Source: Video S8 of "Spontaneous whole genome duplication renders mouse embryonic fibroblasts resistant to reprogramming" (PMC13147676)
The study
The authors culture primary mouse embryonic fibroblasts (MEFs), some of which have two nuclei, and convert them towards induced pluripotent stem cells with retroviral Sox2, Klf4 and Oct4 in iCD1 medium. They follow single cells with one or two nuclei over days.

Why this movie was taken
It belongs to a set following individual mononucleated or binucleated MEFs during reprogramming; which case this file shows is not stated. It is probably from the set without p53 knockdown. H2B-mCherry (red/orange) marks nuclei; the Oct4-GFP (OG2) reporter (green) reports Oct4 expression and is used to score reprogrammed colonies. Single panel, fluorescence over transmitted-light images. The printed clock runs from 0d 1h to 7d 8h, about 1 h per frame; whether zero is the start of infection is unsure. Scale bar 300 µm.

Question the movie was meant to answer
What happens to the tracked cell, its nuclei and any progeny during reprogramming, and does it give rise to Oct4-GFP-positive cells?

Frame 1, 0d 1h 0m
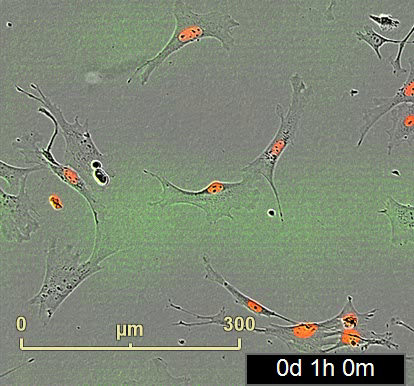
These are primary mouse embryonic fibroblasts, mesenchymal cells that pull themselves along the dish with broad lamellae and trailing tails, and whose Oct4 locus is normally silenced. Retroviral Sox2, Klf4 and Oct4 are meant to override that state. In other reprogramming work, responding cells speed up their cycle, lose mesenchymal shape, pack into epithelial-like colonies, and only later reactivate endogenous pluripotency genes, in a small minority of lineages. The experiment asks whether a cell's starting number of nuclei alters that path, since a binucleated cell that enters mitosis could merge its two chromosome sets into tetraploid daughters.

At this point the cells are still fibroblasts: sparse, spindle-shaped or fan-shaped, with long processes and few contacts. H2B-mCherry marks oval interphase nuclei, with nucleoli showing as dark spots, but several spread cells carry no signal, so not every lineage can be followed by its chromatin. Most labelled cells clearly have one nucleus; in the crowded group by the scale bar, overlapping cells make it unsafe to call any binucleate. A small, shrunken labelled body without a spread cytoplasm is probably a dying cell or its remains. No cell shows Oct4-GFP; the diffuse haze extends over cell-free areas, so it is background and not reporter expression.

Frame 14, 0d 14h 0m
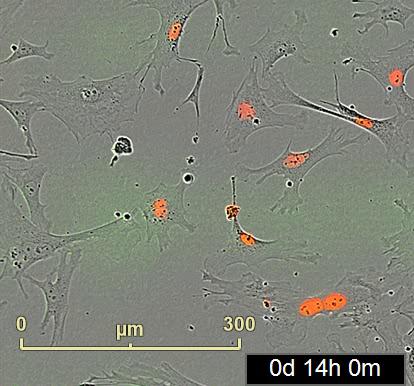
The fibroblasts are still migrating and mesenchymal, and one has already divided. A broad labelled fibroblast with a single nucleus at 8h contracts at 9h, is a rounded refractile body at 10h, and by 11h two labelled nuclei sit in two abutting flat cells, which separate by 14h. This is probably an ordinary mitosis of a mononucleated cell. No cell shows Oct4-GFP above the haze, as expected this early.

The crowded group near the scale bar is now clearer. Two large, similarly bright H2B-mCherry nuclei come together by 3h and stay side by side through 14h, drifting as a pair in one spread cytoplasm with no visible border. This is probably a binucleated cell. Because the nuclei start farther apart, two overlapping cells or a fusion cannot be excluded. Both keep nucleoli, so at the sampled times they are in interphase.

A neighbouring spindle cell migrates away with a shrunken labelled body stuck to it, probably a dead cell's remains, without clear engulfment.

To their left, a labelled cell appears to round up near 5h and respread by 7h, its nucleus now lobed. Failed cytokinesis is possible, but adjacent debris obscures it.

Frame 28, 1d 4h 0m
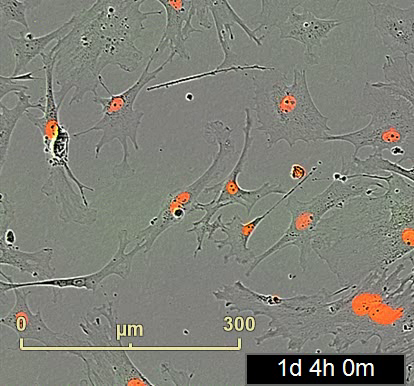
A second fibroblast lineage has now divided. The spindle cell carrying the labelled remains rounds up at 23h, by 1d 0h two smaller nuclei flank the remains, and by 1d 2h two slender mononucleate cells lie close together there. The remains stay beside one daughter, then lie free by 1d 3–4h, which weakens any case for engulfment.

The large paired nuclei behave differently. They travel together for another 14 h in one broad cytoplasm, strengthening the binucleate reading, and their combined outline grows by about half, from roughly 1,300 to 1,900 µm², without separating or condensing into visible chromosomes. This probably reflects growth through interphase, possibly with DNA replication, although flattening could enlarge them too and their saturated signal cannot report DNA content.

The cell that may have failed cytokinesis still has a lobed nucleus or two close nuclei, partly hidden by a round body. All cells remain mesenchymal, and none shows Oct4-GFP above background.

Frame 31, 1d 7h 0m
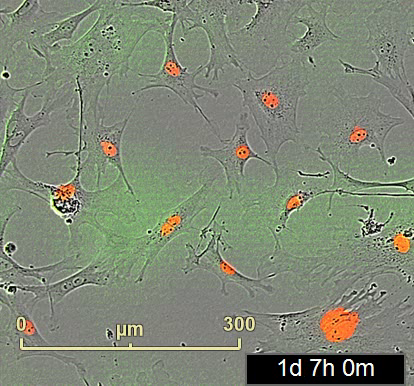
The probable binucleated cell is drawing its two large nuclei together rather than separating them. They go from an end-to-end pair to a compact, overlapping mass, but a seam and nucleoli remain visible, so neither nuclear fusion nor mitosis is shown. Cytoskeletal centring, probably by microtubule motors, could do this, as could a change in cell spreading.

A second polyploid candidate reaches the edge of the field beside it: at 5h at least three large labelled nuclei crowd around a very granular centre, although overlapping cells remain possible there.

In the cell suspected of failed cytokinesis, the obscuring round body clears by 7h, exposing two abutting nuclear profiles in one spindle-shaped cytoplasm. This favours binucleation, though a deeply lobed nucleus remains possible.

The labelled remains contact one probable daughter again at 5–6h and are no longer recognisable at 7h. Detachment or clearance would fit, but no uptake is seen.

A nearby fibroblast abruptly retracts its broad cytoplasm between 6h and 7h, and its nucleus becomes smaller and brighter, probably because the cell is less flattened. All labelled cells remain mesenchymal; the sudden green haze at 7h covers bare dish too, so it does not report Oct4 activation.

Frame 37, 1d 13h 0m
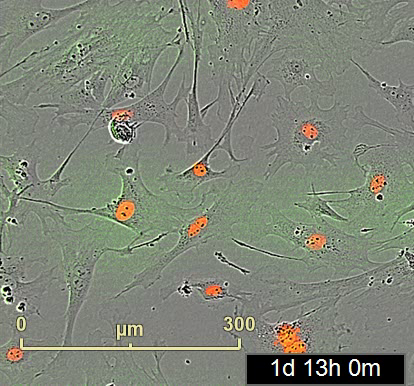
The large, probably binucleated fibroblast has entered mitosis. Its paired nuclei are still in a spread cell at 10h. By 11h it is a bright sphere anchored by fine retraction fibres, by 12h two rounded bodies with H2B-mCherry lie together, and by 13h the cytoplasm is flattening again. The two bodies suggest at least an attempt at cytokinesis. Both chromosome sets probably condensed together, which could combine them on one spindle, but the spindle was missed between hourly samples. At 13h the chromatin is lumpy and no cell border is clear, so incomplete division or missegregation remains possible; vesicles and the clock overlay obscure the outcome. The brief yellow signal in the rounded cells does not persist and is not evidence of Oct4-GFP.

The smaller suspect cell keeps two abutting nuclei in one cytoplasm, strengthening its binucleate reading. The fibroblast that retracted respreads, its nucleus broader and dimmer, supporting reversible flattening. A dark round body, probably dead-cell remains, passes from one fibroblast to another, so it was adherent rather than engulfed.

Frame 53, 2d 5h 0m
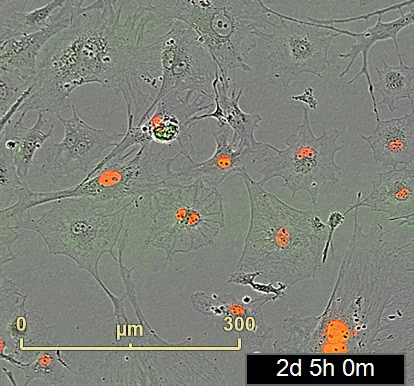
The large fibroblast has left mitosis without producing two clearly separate cells. When it comes back into view at 1d 21h, two very large H2B-mCherry nuclei with nucleoli abut in one spread cytoplasm, and they stay together through 2d 5h. Probably the furrow failed or regressed, leaving a binucleated, polyploid cell, although the clock overlay hid it at 16–18h and a daughter could have been missed. Small labelled specks stay beside the nuclei from 1d 21h to 2d 5h and may be micronuclei from lagging chromosomes.

Two mononucleated cells give the contrast. One above the polyploid cell rounds at 1d 14h and by 15h is two small-nucleated cells joined by a thin bridge, which then part. Another, at the edge of the field, keeps one nucleus through 1d 20h and has two by 21h, again bridged and then moving apart. Both probably completed division, so cytokinesis is not failing generally.

The smaller suspect cell is now convincingly binucleated. Its abutting nuclei turn and separate within one cytoplasm, while the cell changes from a spindle to a polarity-poor disc with radial ribs, probably actin-rich. This spreading alone is not epithelial conversion: no compact colony forms, and no cell shows convincing Oct4-GFP.

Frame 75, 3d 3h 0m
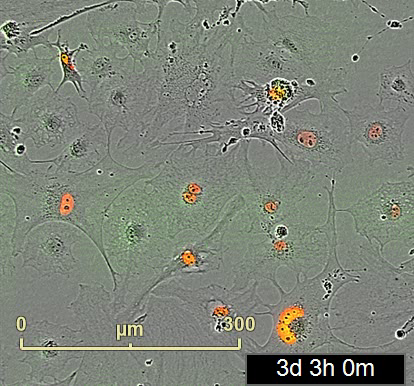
The large polyploid fibroblast remains in interphase and is reorganising around its cell centre. Its two nuclei part by 2d 12h, curve around a granular perinuclear region at 16h and form a horseshoe by 17h that persists to 3d 3h. Their return together within one cytoplasm strengthens the failed-cytokinesis reading. Extra centrosomes kept after that failure may be clustering there, with microtubules and crowded organelles moulding the nuclei. Nucleoli persist, but the seam is often lost in saturated H2B-mCherry, so nuclear fusion is unproven. A mononucleated fibroblast to its left shows a milder, reversible nuclear indentation.

The smaller binucleated cell also has not divided. In contrast, a pale mononucleated fibroblast between them, single-nucleated through 3d 0h, divides: its chromatin becomes compact at 3d 1h as the cell pulls in, and by 2h two smaller nuclei lie apart. No cell border is clear at 3h, so cytokinesis is likely but not shown.

Yellow nuclei probably reflect intense H2B-mCherry, and the green granular body looks like debris. No compact colony or convincing Oct4-GFP expression has appeared.

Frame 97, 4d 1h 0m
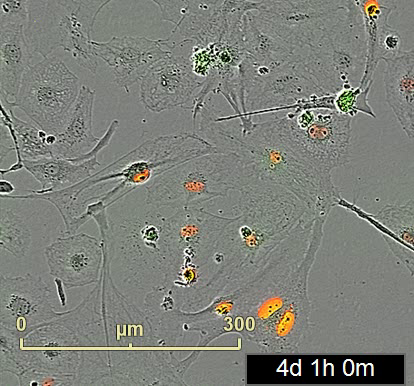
The smaller binucleated fibroblast divides, and its two nuclei go through one shared mitosis. Both nuclei, with nucleoli, stay abutted through 3d 22h; at 3d 23h the disc has pulled in around a single compact H2B-mCherry mass, and at 4d 0h two equal chromatin bodies lie about 50 µm apart, with a faint border between them by 1h. Both chromosome sets therefore probably met on one spindle and segregated into two mononucleate daughters, which would merge two genomes in each. Their nuclei measure about 270 µm², against about 200 µm² in a daughter of the mononucleated fibroblast that divided at 3d 2h. This fits higher ploidy but does not measure it, and the spindle itself was not seen.

The large polyploid fibroblast still has not divided. Its horseshoe opens from about 3d 10h into two elongated, parallel nuclei around the granular centre, so the earlier outline was close packing, not stable nuclear fusion. The nucleoli persist, which means interphase. A labelled cell with at least four nuclei or nuclear lobes crowded around granules comes beside it at 3d 18–19h and leaves by 4d 0h, so multinucleation is not unique to it.

A bright mononucleated fibroblast migrates as a spindle until 3d 22h; at 23h only a shrunken H2B-mCherry body with beaded fragments lies along its course, so it probably died. Other granular green bodies are probably autofluorescent debris; no colony or convincing Oct4-GFP cell has formed.

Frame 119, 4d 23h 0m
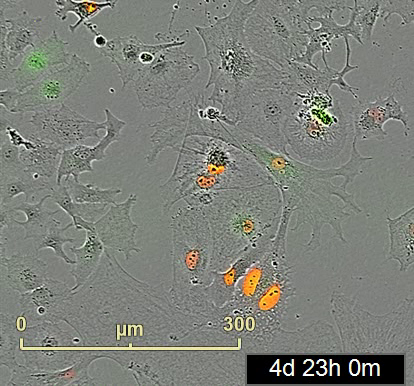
The first cell-associated green signal worth considering as Oct4-GFP is building up. Two adjacent fibroblasts without H2B-mCherry, far from the polyploid cell, brighten from about 4d 12h until their cytoplasm stands out from the now weaker haze; a flat labelled cell brightens more faintly. This labelled cell is one daughter of the mononucleated fibroblast that divided at 3d 2h. Weak early reporter activity is possible, but so is autofluorescence. All three remain flat, solitary-type fibroblasts rather than a compact colony, and none traces to either binucleated cell.

The polyploid cell stays in interphase for the whole interval: its two nuclei keep distinct nucleoli and vesicles gather around them, perhaps from stress or altered endocytic traffic. A third, smaller nucleus beside them belongs to a spindle cell that stretches away at 16h and returns.

The two daughters of the smaller binucleated fibroblast behave independently. One contracts at 19–20h and respreads while the other stays spread, supporting completed division.

A bright mononucleated fibroblast rounds at 12h but respreads with one visible nucleus by 13h, so this was probably contraction or abandoned mitosis. Most debris vanishes between 2h and 3h as the green haze rises, probably a medium change.

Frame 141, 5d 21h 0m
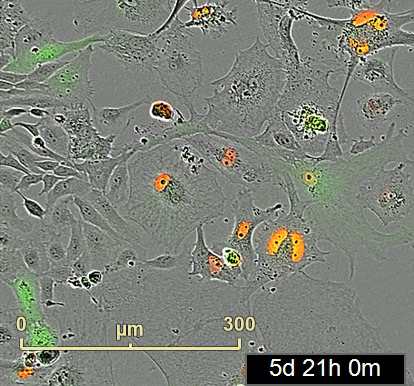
A patch of small unlabelled cells is filling in at the left side, probably by division plus migration from outside the field. From about 5d 10h these slender cells become crowded, with small nuclei and scant cytoplasm, unlike the large flat fibroblasts. This could be early reprogramming, but most lack Oct4-GFP and no compact dome-shaped colony has formed. The stronger green signal is in separate cells: the earlier pair persists, one now a spindle, and another brightens near the lower-left edge. The flat labelled fibroblast beside the polyploid cell also gains signal slowly. Persistence makes reporter activity more plausible, though flat cells could be autofluorescent.

The polyploid cell remains in interphase, its two nucleolated nuclei curving again around its granular centre. Beside it, a flat, small-nucleus fibroblast, the sister of that labelled green cell, collapses between 15h and 17h, leaving a thin tail; the round body there by 19h is probably its dying remains. Sisters from one mononucleated mother have thus diverged.

A bright labelled fibroblast rounds at 10h, respreads, then rounds again by 17h without visible division, suggesting unstable adhesion or stress. A large labelled cell with about three nuclei moves in from above; overlapping cells remain possible.

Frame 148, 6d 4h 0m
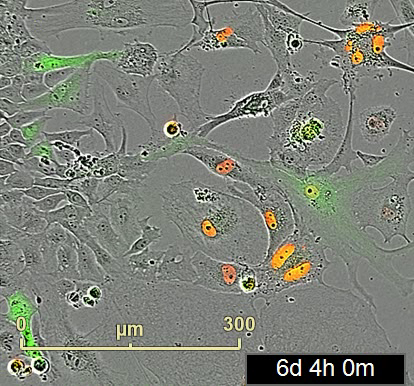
Some candidate Oct4-GFP signal now lies inside the left-hand patch: two small cells become visibly positive by 6d 1h and persist to 4h, while most neighbours stay negative. The patch is packing more closely into polygonal cells, so early epithelial conversion with patchy Oct4 activation is plausible. Autofluorescence remains possible, and there is no domed colony. The lower-left positive cell also brightens, but it contracts as it does, which could simply concentrate its signal. The flat labelled fibroblast beside the polyploid cell is different: its total signal rises well over half while it stays spread, so concentration alone does not explain it.

Other cells are dying. A granular fibroblast bordering the patch darkens and collapses, then becomes a cluster of refractile bodies at 4h. The rounded labelled body above the large disc-shaped cell shrinks and briefly pairs with a smaller body; if this is the fibroblast that rounded repeatedly, it was probably dying.

The polyploid cell's nuclei splay into a V and reorient around its granular centre, with nucleoli intact, so it stays in interphase without visible Oct4-GFP. The disc-shaped cell, the mononucleated fibroblast that rounded and respread on day 4, presses toward it, its nucleus shifting around its granules. One daughter of the smaller binucleated fibroblast stretches along the disc's upper border; the other lies beside the polyploid cell. Neither shows Oct4-GFP.

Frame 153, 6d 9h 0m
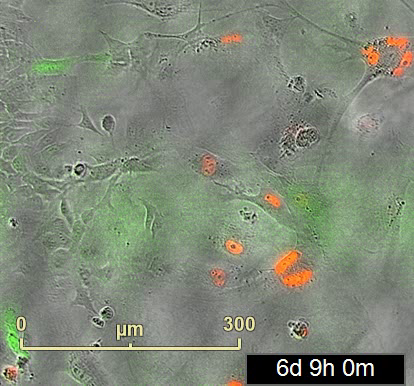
Cell loss, division and gradual reporter activation continue side by side, while the polyploid cell still does not divide. A dark, granular spindle fibroblast above the labelled group pulls in its processes by 5h, becomes a sphere at 6–7h and has left its place by 8h. No daughters appear, so detachment, probably with death, is likelier than mitosis. A small stellate cell bordering the left-hand patch behaves differently: still nucleated and spread at 7h, it becomes two abutting refractile bodies of similar size by 8h. This paired shape fits the end of mitosis, though early death cannot be excluded at this point.

Several small cells in that patch keep cell-confined candidate Oct4-GFP through 8h, which strengthens patchy activation, though no domed colony forms.

The polyploid cell's two nuclei stay paired with nucleoli intact through 8h, so it remains in interphase. The spindle cell curved beside it withdraws its tail and migrates away as its nucleus turns.

At 9h, blur and green haze hide cell borders and weak reporter signal. Several rounded bodies have also gone or shifted, possibly through a medium change, so the patch's apparent loss of Oct4-GFP cannot be read as silencing.

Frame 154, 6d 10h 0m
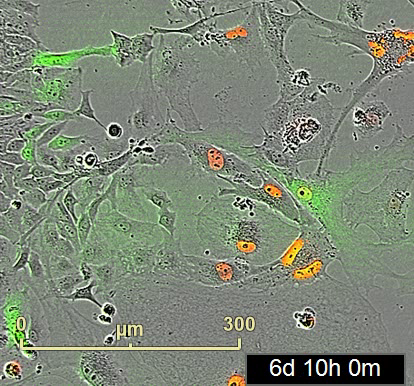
The left-hand patch has kept its candidate Oct4-GFP: at 10h sharp focus shows several small polygonal or spindle cells with signal filling their cytoplasm among negative neighbours. The apparent loss at 9h was therefore optical. Such mosaicism fits stochastic Oct4 activation in a few cells, but the patch is still flat, with no domed colony. At its border, two small spread cells with nucleoli lie where the stellate cell became paired bodies at 8h, so that cell divided and did not die.

A large, flat fibroblast beside the polyploid cell also carries the signal, through its cytoplasm and over a weakly H2B-mCherry-positive nucleus. It descends from the mononucleated fibroblast that divided at 3d 2h, so here signal arose without a visible binucleate stage. GFP can diffuse into nuclei, so reporter expression is plausible, but this mesenchymal shape is not that of a reprogrammed cell, and autofluorescence remains possible.

The polyploid cell stays in interphase, its two nuclei parted and bowed around the granular centre, with nucleoli intact. Its cytoplasm lacks comparable green signal, so the yellower nuclei probably reflect intense H2B-mCherry and not Oct4 activation. The multinucleated cell above has irregular, perhaps lobed nuclei crowded around granules, probably a stressed state.

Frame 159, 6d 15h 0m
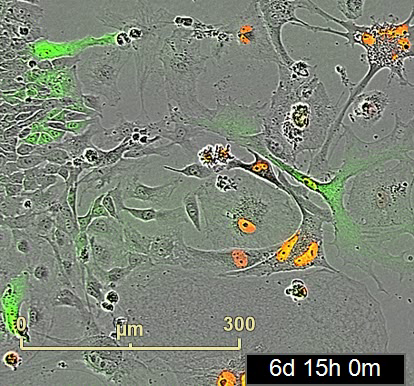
Cell death is thinning the labelled fibroblasts around the polyploid cell, and it takes one daughter of the smaller binucleated fibroblast. This daughter, stretched above the disc-shaped cell, keeps a smooth oval nucleus with nucleoli through 14h. By 15h blebbed clusters with scattered H2B-mCherry fragments occupy its place, so apoptosis is far likelier than mitosis. Its sister beside the polyploid cell keeps an intact nucleus without clear Oct4-GFP. The neighbouring spindle cell narrows and darkens from 13h, and the flat candidate-reporter cell contracts by 15h. Its brighter signal may therefore be concentrated GFP rather than new Oct4 expression. Lost mechanical support or a shared stress could explain both.

The polyploid cell also draws in its edges, but its two nuclei, now nearly parallel, keep their nucleoli; it remains in interphase without clear Oct4-GFP.

In the left-hand patch, candidate Oct4-GFP cells are probably multiplying. About four small positive cells in one group at 13h are replaced at 14h by rounded bodies, some in abutting pairs, and by 15h seven or eight smaller positive cells lie there. Division explains this better than contraction alone, though some negative cells may have switched on. Packing tightens, strengthening local epithelial conversion, still without a domed colony. Two polygonal cells beside the green spindle became persistent refractile spheres by 11h, probably dying.

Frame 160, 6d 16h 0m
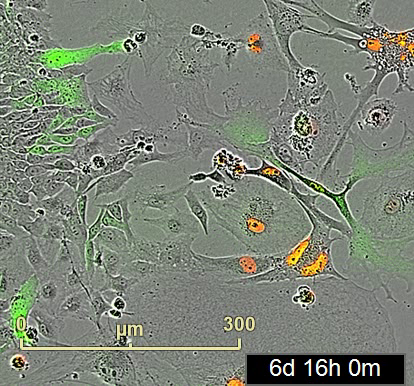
The fibroblasts beside the dying cell are still contracting, so the loss of adhesion there appears to be spreading. The blebbed remains with H2B-mCherry fragments are drawn up against the labelled spindle cell, whose nucleus flattens lengthwise but keeps its nucleoli. This fits adhesion or traction, and no uptake is seen. A small unlabelled spindle cell on the other side collapses into a dark, beaded strand, probably from retraction or early death. By contrast, two spindle cells nearer the left-hand patch spread flatter, so the stress is not shared across the dish.

The candidate-reporter fibroblast stretches into a narrow strand and its nucleus thins with it. Its signal does not rise further, which gives no support for rapid new Oct4 expression and leaves shape change as the simpler reading of the earlier brightening.

The polyploid cell still holds two nucleolated nuclei, one more bowed around the granular centre, and remains in interphase without clear Oct4-GFP. Patchy signal persists in the left-hand patch, which is still flat.

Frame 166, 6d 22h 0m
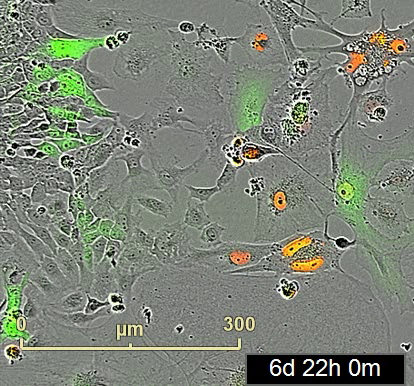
The flat candidate-reporter fibroblast is migrating and not dying. From 16h to 19h its nucleus travels along the narrow strand into the broad lamella and rounds up, leaving a thread-like tail. Its earlier narrowing was therefore probably tail retraction, as actomyosin pushes or microtubule motors pull the nucleus forward. Its signal is diffuse again, which argues against a sharp Oct4 rise. A separate, fan-shaped green patch stays behind above the labelled group and brightens, probably a second flat positive cell without H2B-mCherry.

Its neighbours diverge. The labelled spindle cell shortens around an increasingly lumpy nucleus, probably early death, and an unlabelled one withdraws into a dark ball on a thread. The beaded cell I suspected was dying respreads by 17–18h. Lower down, two small cells at 18h become a row of at least three rounded bodies at 19h and about four small flat cells by 20h, so division is probable.

In the left-hand patch, candidate Oct4-GFP strengthens above, while the lower positive spindle cells give way to more numerous, compact polygonal ones, probably through division, supporting epithelial conversion without a dome.

The polyploid cell's nuclei become parallel around its granular centre, nucleoli intact: still interphase, without clear Oct4-GFP.

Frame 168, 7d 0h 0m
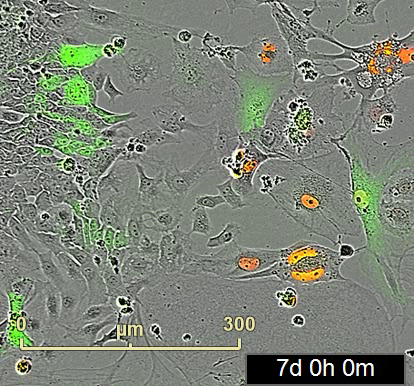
The left-hand patch is tightening while its candidate Oct4-GFP stays mosaic. Its positive small cells pull in at 23h, opening gaps, then respread by 7d 0h into a closer-packed sheet, so this was a reversible contraction. The large positive cell above rounds out without clearly brightening, and a small negative cell leaves the patch edge as a spindle. That mix suggests incomplete epithelial conversion, still with no dome.

The labelled spindle cell I thought was dying broadens again beside the remains by 0h; its lumpy nucleus may reflect contraction or compression, so death is now less certain.

The disc-shaped mononucleated fibroblast migrates away from nearby debris, carrying its nucleus and perinuclear granules about 40 µm. The flat candidate-reporter fibroblast narrows as it approaches, perhaps through contact or traction, and looks slightly brighter when narrow, as concentration of existing signal predicts.

The multinucleated cell's nuclei become more irregular and dispersed, probably through stress or fragmentation. The polyploid cell's nucleolated nuclei bow around its granular centre, still in interphase without clear Oct4-GFP. The surviving daughter of the smaller binucleated cell lies beside it, mononucleate and also negative.

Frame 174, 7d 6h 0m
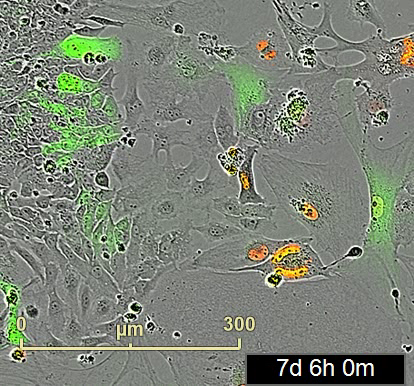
The left-hand patch is losing, retaining and rearranging positive cells at once. One small candidate Oct4-GFP cell condenses into a bright body at 1–2h and loses its signal by 5h, probably by death and membrane leakage. Two positive spindle cells at the margin become polygonal by 3h and stay so. The negative spindle cell I thought was leaving reattaches, closing a gap beside them. Renewed adhesion supports epithelial conversion, still without a dome.

The disc-shaped mononucleated fibroblast draws a clump of dead-cell remains from its edge to its nucleus by 5–6h. Engulfment with transport along microtubules is possible, as is surface carriage by actin flow.

The labelled spindle cell extends and its nucleus lengthens, so it was not dying. The flat candidate-reporter fibroblast changes little: it widens slightly while its local signal holds and its total rises only about a tenth, so neither dilution nor a burst of new expression is evident.

Debris presses on the polyploid cell, whose two nuclei bow closer around its granular centre, undivided and without clear Oct4-GFP.

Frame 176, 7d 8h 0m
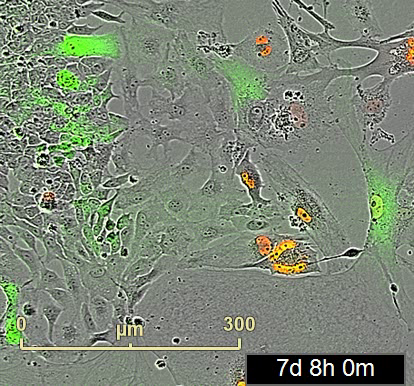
By the end of the movie, the large polyploid fibroblast has neither divided successfully nor activated clear Oct4-GFP. At 8h the debris is gone and its two nuclei show intact nucleoli, curving around the granular centre with one pair of ends touching, so it remains in interphase. Its attempt at division about six days earlier probably left it arrested. In other cells, extra centrosomes after failed cytokinesis can activate p53 and p21 (PMC5287111), although gently produced binucleate human fibroblasts can keep cycling (PMC554097); this movie cannot test p53.

Dead-cell remains are also lost or displaced from several other cells between 7h and 8h, as the green haze rises, probably by a medium change, so much of this material was surface-bound. The clump on the disc-shaped fibroblast shrinks and shifts off its nucleus, making my engulfment reading less likely. That cell abruptly narrows and elongates, probably through actomyosin contraction.

The surviving daughter of the smaller binucleated fibroblast is pressed against the polyploid cell, undivided and without clear Oct4-GFP. In the left-hand patch, candidate Oct4-GFP stays mosaic. The lower positive cells contract, without a dome. These H2B-mCherry-negative cells cannot be traced to either binucleated fibroblast, so neither demonstrably yielded reprogrammed progeny.

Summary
Sox2, Klf4 and Oct4 are meant to push fibroblasts towards faster cycling, epithelial packing and, in a few lineages, Oct4 reactivation. Here the lineages diverge. A large, probably binucleated fibroblast rounds up at about 1d 11h, with two rounded bodies at 12h. It is back as one spread cell with two very large nuclei by 1d 21h, so cytokinesis probably failed. It then stays undivided to 7d 8h, its nucleoli intact and its nuclei bending around a granular cell centre. A smaller binucleated fibroblast spreads into a disc and divides: two nuclei at 3d 22h, one compact chromatin mass at 23h, two separate nuclei at 4d 0h. One mononucleate daughter dies at about 6d 15h; the other survives undivided. Several mononucleated fibroblasts also divide in the first three days, and several labelled cells die or detach, mainly from day 4.

Unlabelled small cells crowd in at the left from about 5d 10h. Some carry candidate Oct4-GFP by 6d 1h; positive cells probably divide there (6d 13h to 15h), and the patch grows more compact and polygonal to 7d 8h. Expression stays mosaic and no domed colony forms, so conversion looks partial.

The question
The movie answers this partly, and it does not state which cell was tracked. If it was the large binucleated fibroblast, it tried to divide (1d 10h to 13h) but probably formed no separate daughters, and remained binucleated without clear Oct4-GFP (2d 5h, 5d 21h, 6d 16h, 7d 8h). The clock overlay hid part of the outcome, so a lost daughter is possible. If it was the smaller one, its two nuclei probably shared one mitosis and gave two mononucleate daughters by 4d 0h, likely of raised ploidy. Neither became clearly Oct4-GFP-positive: one died and one was still flat and negative at 7d 8h. The candidate Oct4-GFP-positive patch (6d 16h, 7d 8h) lacks visible H2B-mCherry and cannot be traced to either cell. The only traced labelled cell with candidate signal comes from a mononucleated fibroblast that divided at 3d 2h; its sister died on day 5, and it stayed mesenchymal.

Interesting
1. The two binucleated fibroblasts end differently: one merges its chromosome sets into two mononucleate daughters, the other exits mitosis still binucleated and stops. Size, ploidy or centrosome number could decide this, but that is a guess. In the polyploid cell the nuclei then switch between horseshoe, V and parallel shapes around the granular centre, perhaps moulded by microtubules from clustered centrosomes. Centrosome and lamin staining, p21 staining and brief nocodazole treatment would test these ideas.

2. Small H2B-mCherry specks lie beside the polyploid cell's nuclei from 1d 21h, after the failed division, and similar specks are still there at 4d 1h. Moving with the nuclei for days favours micronuclei from lagging chromosomes over debris, with moderate confidence. Imaging mitosis every few minutes, then staining for centromeres, lamin and p21, would link missegregation to the later lack of division.

3. Flat, mesenchymal cells carry green signal. In the traced labelled one, concentration probably explains brightening as it narrows around 6d 15h, but its total signal rose several-fold from 4d 21h to 6d 8h while it stayed spread, and flat neighbours stayed at background. This favours weak Oct4 activation without epithelial conversion over a general autofluorescence, though it does not exclude it in that cell. Reporter-negative controls, spectral imaging and endogenous Oct4 and E-cadherin staining would separate these.

